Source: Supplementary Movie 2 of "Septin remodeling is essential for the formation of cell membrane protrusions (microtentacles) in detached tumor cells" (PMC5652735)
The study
The authors detach cultured human tumor cells from their substrate and study the long, mostly microtubule-based membrane protrusions, called microtentacles, that such cells can form. They test the roles of septins, Cdc42 and Borg proteins, and compare microtentacles with the protrusions induced by CDT, a Clostridium difficile toxin that ADP-ribosylates actin and blocks its polymerization.

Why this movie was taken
To follow the endoplasmic reticulum (ER) in living, detached MDA-MB-436 breast cancer cells, here after CDT treatment. Left panel: transmitted light, apparently DIC. Right panel: the same field in fluorescence, shown in grey, presumably the ER marker; the text available does not name it. The printed clock runs from 00:00 to 03:41, most likely min:s, or about 5 s per frame over 45 frames. Scale bar 10 µm. Unsure: the file has no caption; file order suggests Movie 2, but Movie 3 (ER in detached MDA-MB-436 cells, no CDT mentioned) is possible.

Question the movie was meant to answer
Where is the ER in a detached cell, in the cell body and any protrusions, and does its distribution change over time?

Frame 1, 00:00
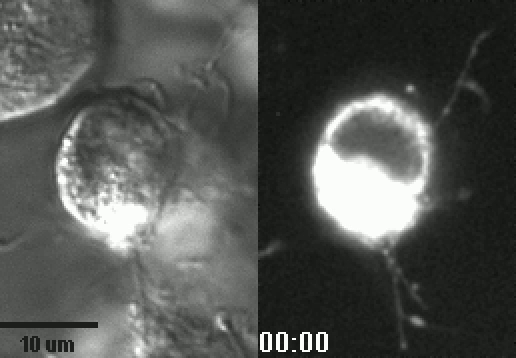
This breast cancer cell has lost its substrate and rounded up, so its shape now depends on the balance between a contractile actin cortex and microtubules pressing outward. In detached tumor cells, microtubules that overcome the cortex raise the membrane into microtentacles; CDT, if this is the treated sample, tips that balance by blocking actin polymerization. The ER normally spreads along microtubules, pulled by motors or carried on growing tips, so the movie asks whether it enters these protrusions and moves within them.

At the start, the presumed ER marker is strongly polarized. ER-rich cytoplasm fills one side of the cell, while a large marker-poor region, almost certainly the nucleus, sits off-center, leaving only a thin shell of ER, probably including the nuclear envelope, around its far side. The dense mass is saturated, so its internal organization cannot be read. Marker already extends into thin, partly branched protrusions from opposite sides of the cell, reaching roughly 10 µm. Its beaded pattern suggests narrow tubules with local swellings or separate vesicles, although cytosolic or plasma-membrane marker could look similar. Breaks in the signal may be ER-poor stretches or parts out of focus. The adjacent cell lacks detectable marker, probably because it does not express it.

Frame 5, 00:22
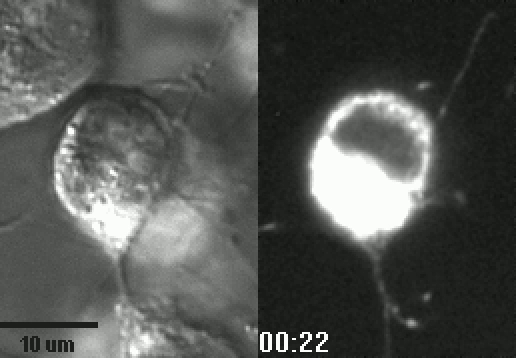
The cell's protrusions are rearranging within seconds, while the bulk ER barely changes: the ER-rich mass and the nucleus keep their places, and only small bright patches shift in the thin perinuclear shell. That contrast suggests the protrusions are flexible and mobile, whereas the crowded cell-body ER is held in place, probably by the bulky nucleus and dense cytoplasm.

At the ER-rich pole, the cell surface draws out into a cone, and marker-bearing strands converge there on one stalk. Tension along an attached protrusion, perhaps to the cell below, or microtubules bundling as their membranes merge could do this. One process bends into a hook while keeping its bright swelling near the end, and its partner now reaches farther out. On the opposite side, a long protrusion straightens with marker still along it. Swinging into focus could mimic growth, so neither ER transport nor microtubule extension is established. The side "branch" there separated within five seconds, so it was probably a separate protrusion crossing the first.

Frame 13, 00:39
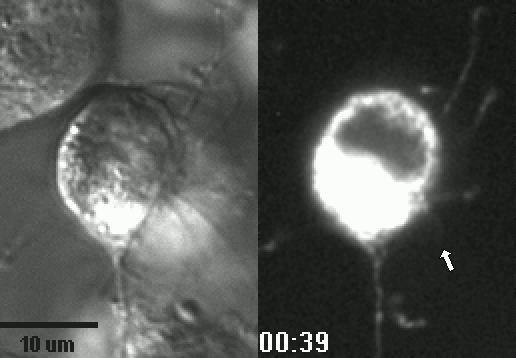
Marker-bearing membrane comes briefly into sharp view in one protrusion and blurs again within about ten seconds. A strand on the flank of the ER-rich mass is bright for about 2 µm at 00:28, with a faint, blurred continuation, and is sharp for about 4 µm and bent toward the stalk by 00:33. By 00:39, at the site marked by the authors' arrow, it has swung away from the stalk and faded to a blur of much the same length. Because the faint continuation was there before the strand sharpened, the apparent gain of 0.3–0.4 µm/s is not a reliable growth rate; it would also exceed the 0.17–0.26 µm/s of microtubules in Caco-2 cells before and after CDT [PMC2757728]. In transmitted light a thin process about 4 µm long still leaves the flank there at 00:39, so the protrusion has not collapsed. Swinging through the focal plane explains most of this, although some thinning or recoil of its ER cannot be excluded.

Other protrusions sway too: the longest curves at its tip, and another drifts toward the cell. The hooked process no longer visibly joins the stalk, so part of the convergence I described earlier was probably overlap. The saturated cell-body ER and the nucleus stay put, and the stalk persists.

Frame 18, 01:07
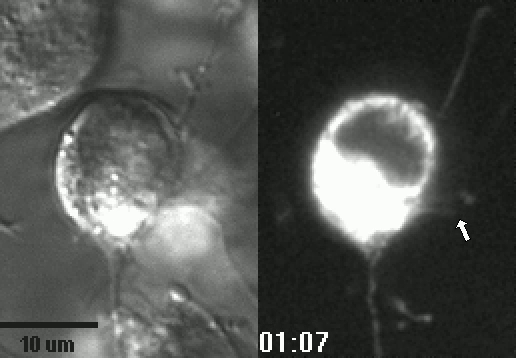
The marked process has probably pivoted: the authors' arrow follows a very faint site around the flank, and by 01:07 a thin marker-bearing strand about 3 µm long lies there, between the beaded process and the stalk. Regrowth of a separate strand remains possible. The neighbouring bead blurs and sharpens but stays about 4–4.5 µm from the cell, so its membrane shows no net transport.

From 00:45 a long, straight process, followed for at least 7 µm, is sharp in transmitted light at the same flank, yet the marker shows nothing along it. It could be an ER-poor protrusion, one belonging to an unlabelled neighbour, or one lying outside the fluorescence focus.

Farther round, one curved protrusion dims in the marker around 00:56, while a matching thin process remains visible in transmitted light. Its membrane has therefore probably not collapsed; the process drifted out of focus, or its ER thinned or withdrew. A small marker-bearing spot near the nuclear side comes to lie against the cell, as if a short process folded inward. In the cone, strands form an open mesh feeding the persistent stalk, while the bulk ER and nucleus hold position.

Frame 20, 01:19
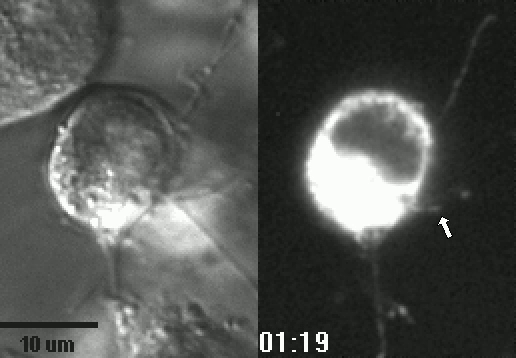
The marked protrusion now looks as if its ER is drawing back toward the cell. The marker-bearing strand shortens from about 3 to 2 µm by 01:19, and the authors' arrow follows its end inward. The bead beside it does not come in with it, so cell drift alone does not explain the change. This slow loss, near 0.1 µm/s, could reflect retraction of an ER tubule along its microtubules or shortening of the whole process. The strand also brightens two- to three-fold as it shortens, so simple defocus does not explain the loss; membrane gathering in a shorter tubule would do this, but so would tilting toward the line of sight, which would also foreshorten it.

Tilting is a real concern: a marker-bearing process beside the stalk swings sharply into view at 01:13, and the curved one beyond the nuclear side, nearly lost since 00:56, returns in the same frame; both are gone six seconds later, too briefly to read as growth and collapse. The branched process near the stalk folds into a compact cluster.

The cell body shifts by roughly half a micrometre away from the stalk while the cone blunts and the stalk's upper part dims. The stalk persists in transmitted light, so it has not broken; its ER has thinned there or moved out of focus. The bulk ER and nucleus move together as a unit.

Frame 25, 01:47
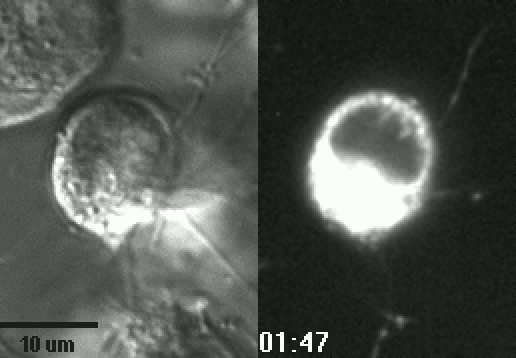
The marked process finishes losing its visible ER: the marker-bearing strand shortens from about 2 µm to a stub by 01:24, then merges with the flank of the ER-rich mass by 01:35, beside a round marker-poor spot that has been at this flank since the start. Its neighbour does not follow: its bead swings about 0.7 µm outward between 01:30 and 01:35, comes partly back, and lies about 1 µm out by 01:47, so the processes move independently rather than contracting together. From 01:35, a short process without detectable marker shows in transmitted light near the vanished strand. If it is the same process, its ER withdrew while its membrane and core survived, but it could be another process, or one swung out of the fluorescence focus.

The stalk regains marker in its upper part between 01:24 and 01:35, when it bows, then loses it again: by 01:41 the upper 3–4 µm is barely above background, while the lower part stays bright and the stalk remains in transmitted light. This rapid return and loss favour focus over ER thinning, and the bow argues against the steady tension I suggested earlier. The cone's mesh settles against the cell. Bulk ER and nucleus keep their arrangement.

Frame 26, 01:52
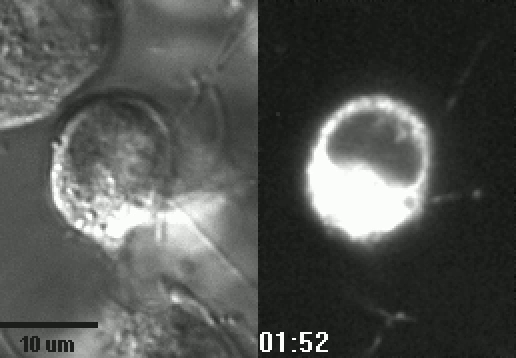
The beaded process now shows a clearer ER connection to the cell. Marker brightens along its shaft beside the flank, while the bead stays put even as the cell body shifts by about 0.4 µm toward the stalk and 0.2 µm away from the bead. ER may have entered the base, or the shaft may simply have tilted into focus. The bead does not follow the cell, which suggests a compliant process or a bead held independently.

On the nuclear side, the long protrusion fades to faint marker segments. The stalk's upper part is still missing in fluorescence and now blurs in transmitted light too, so defocus probably explains much of its loss. A faint marker thread runs obliquely from the branched cluster toward the cell instead, as if the stalk's upper end had swung aside. A curved process near the nuclear side and another near the stalk become sharp in transmitted light without detectable marker. They may be ER-poor or belong to unlabelled neighbours.

The round marker-poor spot at the flank persists, most likely as an ER-excluding vacuole or droplet. ER and nucleus keep their polarity, but the marker-poor nuclear section has widened by about a quarter since the start while the cell outline has not. The cell has probably rolled or settled slightly through the focal plane, though some of the dense ER may have spread.

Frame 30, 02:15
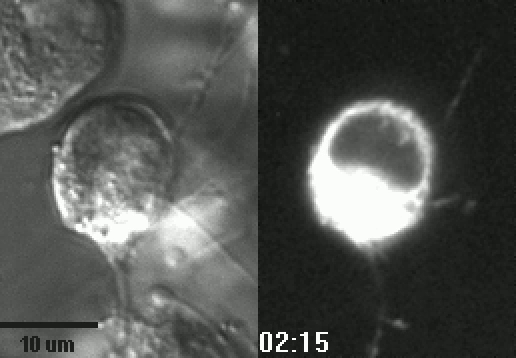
The stalk has survived its apparent disappearance. The ER-rich pole draws out into a cone again, the stalk is clear in transmitted light by 02:04, and from 02:09 a faint marker-bearing thread runs along it toward the branched cluster. The thread's upper end swings round as it straightens, so a flexible process returning to focus explains this better than new ER entry. The cell body moves about 0.5 µm toward the stalk, but the adjacent cell shifts the same way, so drift rather than stalk tension is likely.

A bead-tipped process appears beside the ER-rich mass only at 02:09, about 2 µm apart in the two panels. If it is one process, it moved between sequential exposures. I should therefore trust my earlier "marker-free" processes less as evidence of ER withdrawal, although the long straight one at the flank has now stayed unmarked in many successive frames.

The beaded process tilts: its bead blurs and swings about 1 µm, mostly sideways along the flank toward the stalk and only about 0.5 µm closer to the cell, without clear retraction. Bulk ER, nucleus and vacuole-like spot keep their arrangement.

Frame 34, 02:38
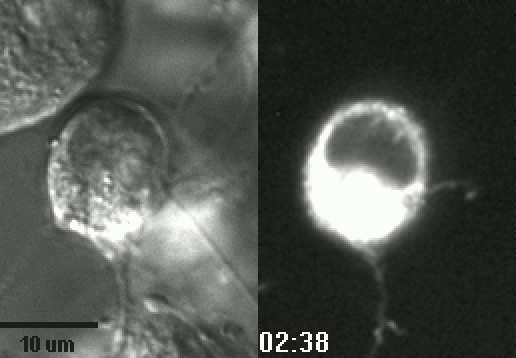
The ER marker now forms one nearly continuous thread from the cone along the stalk to its branched tip. Because the marker brightens along most of the shaft between 02:32 and 02:38, without a visible advancing front, the stalk has more likely settled into focus than filled with new ER. If so, marker-bearing membrane probably persisted there through the earlier dimming.

The beaded process behaves similarly: its shaft arches and becomes traceable almost to the bead, favouring a single compliant protrusion over a separate vesicle. The cell shifts about 0.4 µm away while the bead does not follow, yet the shaft stays curved, so it is not pulled taut. Beyond the nucleus, the long protrusion kinks at 02:26, then loses visible marker by 02:32 as its transmitted-light outline blurs, suggesting bending out of focus.

Bulk ER stays polarized. Small marker-bearing spurs persist at the nuclear margin, possibly nuclear-envelope folds or ER overlying the nucleus.

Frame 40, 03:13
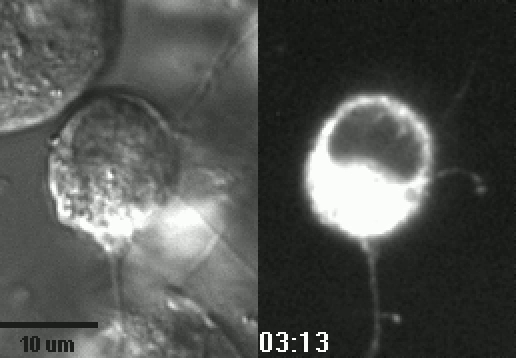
The stalk's marker brightens strongly before the stalk straightens: its upper 3–4 µm gains about threefold between 02:38 and 02:49, first beside the cone and one frame later farther out, while the lower stalk dims to an isolated bright bulb by 02:55. ER sliding outward from the cell could look like this, at roughly 0.2 µm/s, but a stalk tilting so that its base enters focus as its far end leaves would also do it, and the lower stalk is back by 03:13. The kink has gone by about 02:55, but the cell body shifts roughly 0.5 µm away mainly after 03:06. The cell therefore did not pull the stalk straight; relaxation of a stiff microtubule core or fluid drag could do so.

At the cone, the separate strands draw together into a narrower base. The link between the beaded side branch and the stalk fades from 02:43, then a thin link is visible again by 03:13, suggesting a narrow neck, although two overlapping processes could look the same.

Beyond the nucleus, the long protrusion returns at 02:49 in both panels, supporting bending out of focus rather than collapse. The beaded process arches into a hook, and its bead ends about 0.7–0.8 µm farther from the cell, more than the cell's own shift explains. Bulk ER stays polarized beside the nucleus.

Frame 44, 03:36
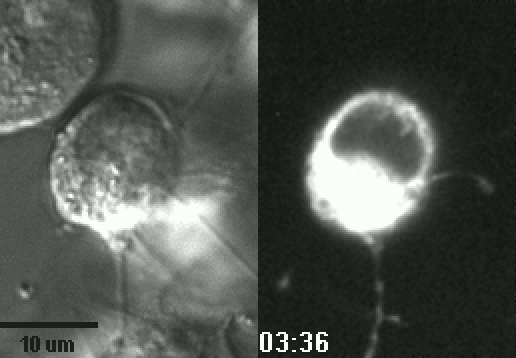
The cell's ER is still held beside the nucleus while the ER-bearing processes flex, each in its own way. The hooked process opens between 03:19 and 03:30, then arches again as its end lies about 0.7–1 µm farther out. Marker can now be followed from the flank into that end, supporting continuous membrane inside one compliant process. Its unbending explains part of the gain in reach, so extension is not established.

On the stalk, the beaded side branch stays linked throughout and moves with it, favouring a true junction over the overlap I considered earlier. Swellings appear along the stalk without a clear run in one direction, so directed ER transport is not evident. Thin processes fan out from the cone in transmitted light with little or no detectable marker.

Within the ER-rich mass, a round marker-poor spot about 1 µm wide becomes clear from 03:24 on the flank opposite the first, where a paler patch showed at 01:02–01:13 and again from 01:35. It is probably another vacuole or droplet, brought into view as the cell rolls slightly. A marker-bright bead comes into view beside the ER-rich mass at 03:30 and shows a short faint tail by 03:36. It resembles the bead-tipped process seen at 02:09, so it is more likely a process swinging in than a free particle.

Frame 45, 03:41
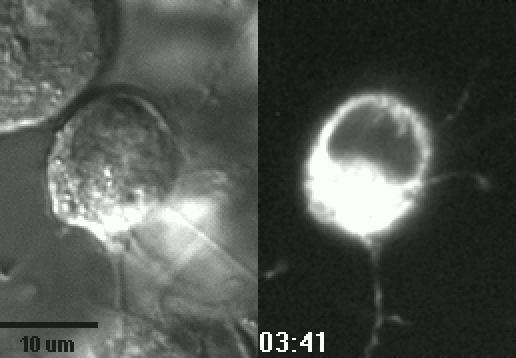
The detached cell's ER arrangement holds to the end of the movie: a dense mass beside the nucleus, a thin perinuclear shell, and fine extensions into some flexible processes. Beyond the nucleus, about 7 µm of beaded, marker-bearing process reappears within five to six seconds. Transmitted light already showed a long process there at 03:36, and faint marker lay along it at 03:24–03:30, so bending into focus is far likelier than ER filling it, which would require about 1.3 µm/s. Its gap near the cell may be ER-poor or defocused.

The hooked process flattens slightly without reaching farther, and the stalk's side branch stays attached as it kinks, supporting a true junction. The second marker-poor spot blurs into a paler patch, making its identity as a vacuole less certain. The bright bead beside the ER-rich mass now trails a tail about 2 µm long, as a process would. Marker-bearing spurs and a faint line at the nucleus fit envelope folds or overlying ER.

Overall, the movie supports ER-marked membrane persisting in moving processes; directed ER transport and a CDT effect remain unproven, since this movie shows one treated cell and no untreated comparison.

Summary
This detached breast cancer cell keeps most of its ER packed beside an off-center nucleus, with a thin ER shell around the nucleus's far side. The crowded cytoplasm and bulky nucleus probably hold that polarity, which lasts from 00:00 to 03:41 despite small cell shifts. Finer ER-marked membrane extends into flexible processes, probably along microtubules, although no microtubules were labelled.

The processes change within seconds. A strand about 4 µm long is sharp at 00:33 and has swung and blurred, without clearly shortening, by 00:39. A strand at the arrowed site shortens from about 3 µm at 01:07 to a stub by 01:24 and merges with the flank by 01:35, while its beaded neighbour stays out, so the processes behave independently. The stalk at the ER-rich pole loses visible marker from its upper part between 01:41 and 02:04, forms a nearly continuous thread by 02:38, brightens about threefold near the cell by 02:49 and straightens. The beaded process arches but keeps its terminal swelling. Bending through focus explains most reappearances, so real ER entry and withdrawal cannot be separated from it.

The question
The movie answers the question partly. Location is fairly clear: if the marker is ER-specific, ER is concentrated beside the nucleus and also enters some protrusions. Frames at 00:00, 02:38 and 03:41 show this best, with marker traceable along the stalk and the beaded process. Not every process carries it: a long straight one at the flank, sharp in transmitted light from 00:45, shows no marker, though it may be a neighbour's or outside the fluorescence focus.

Bulk polarity does not change, although saturation hides movement inside the mass. The nuclear section does widen, from about 39 to 49 µm², mostly by 01:58, which fits slight rolling or settling through focus. Distribution in protrusions appears to change, most suggestively when the arrowed strand shortens and brightens between 01:07 and 01:35. However, the stalk's loss and return (01:35, 01:52, 02:38) shows that defocus can mimic ER loss. Directed transport is unproven, and one cell cannot show a CDT effect. In the companion ER movie, probably the untreated cell, a short marker-bearing strand also swings beside the cell within seconds, so such movement need not depend on CDT; display and cell differ too much for a quantitative comparison.

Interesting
First, one process keeps a bright terminal swelling for most of the movie, even while bending. It could be a local ER reservoir, a trapped vesicle or a membrane bulb. I am confident that it persists, but not of its identity. Luminal and membrane ER markers with a plasma-membrane dye, plus photobleaching of the swelling, would test identity and continuity.

Second, marker-bearing spurs recur inside the nuclear margin (01:52, 02:38, 03:41). They could be nuclear-envelope folds, perhaps formed as the nucleus rounds with the cell, or overlying ER. Confidence is low to moderate; lamin and DNA labels in optical sections, compared with attached cells, would decide.

Third, the most persistent stalk arises from the ER-rich pole, opposite the nucleus. Between 02:38 and 02:49 its marker brightens first beside the cell and then farther out, as entering ER or a tilting stalk would make it. A centrosome at that pole could organize both ER and stalk microtubules, or the nucleus could simply displace both. One cell makes this weak; volumetric imaging with centrosome and microtubule labels across many cells, with and without nocodazole, would test it.

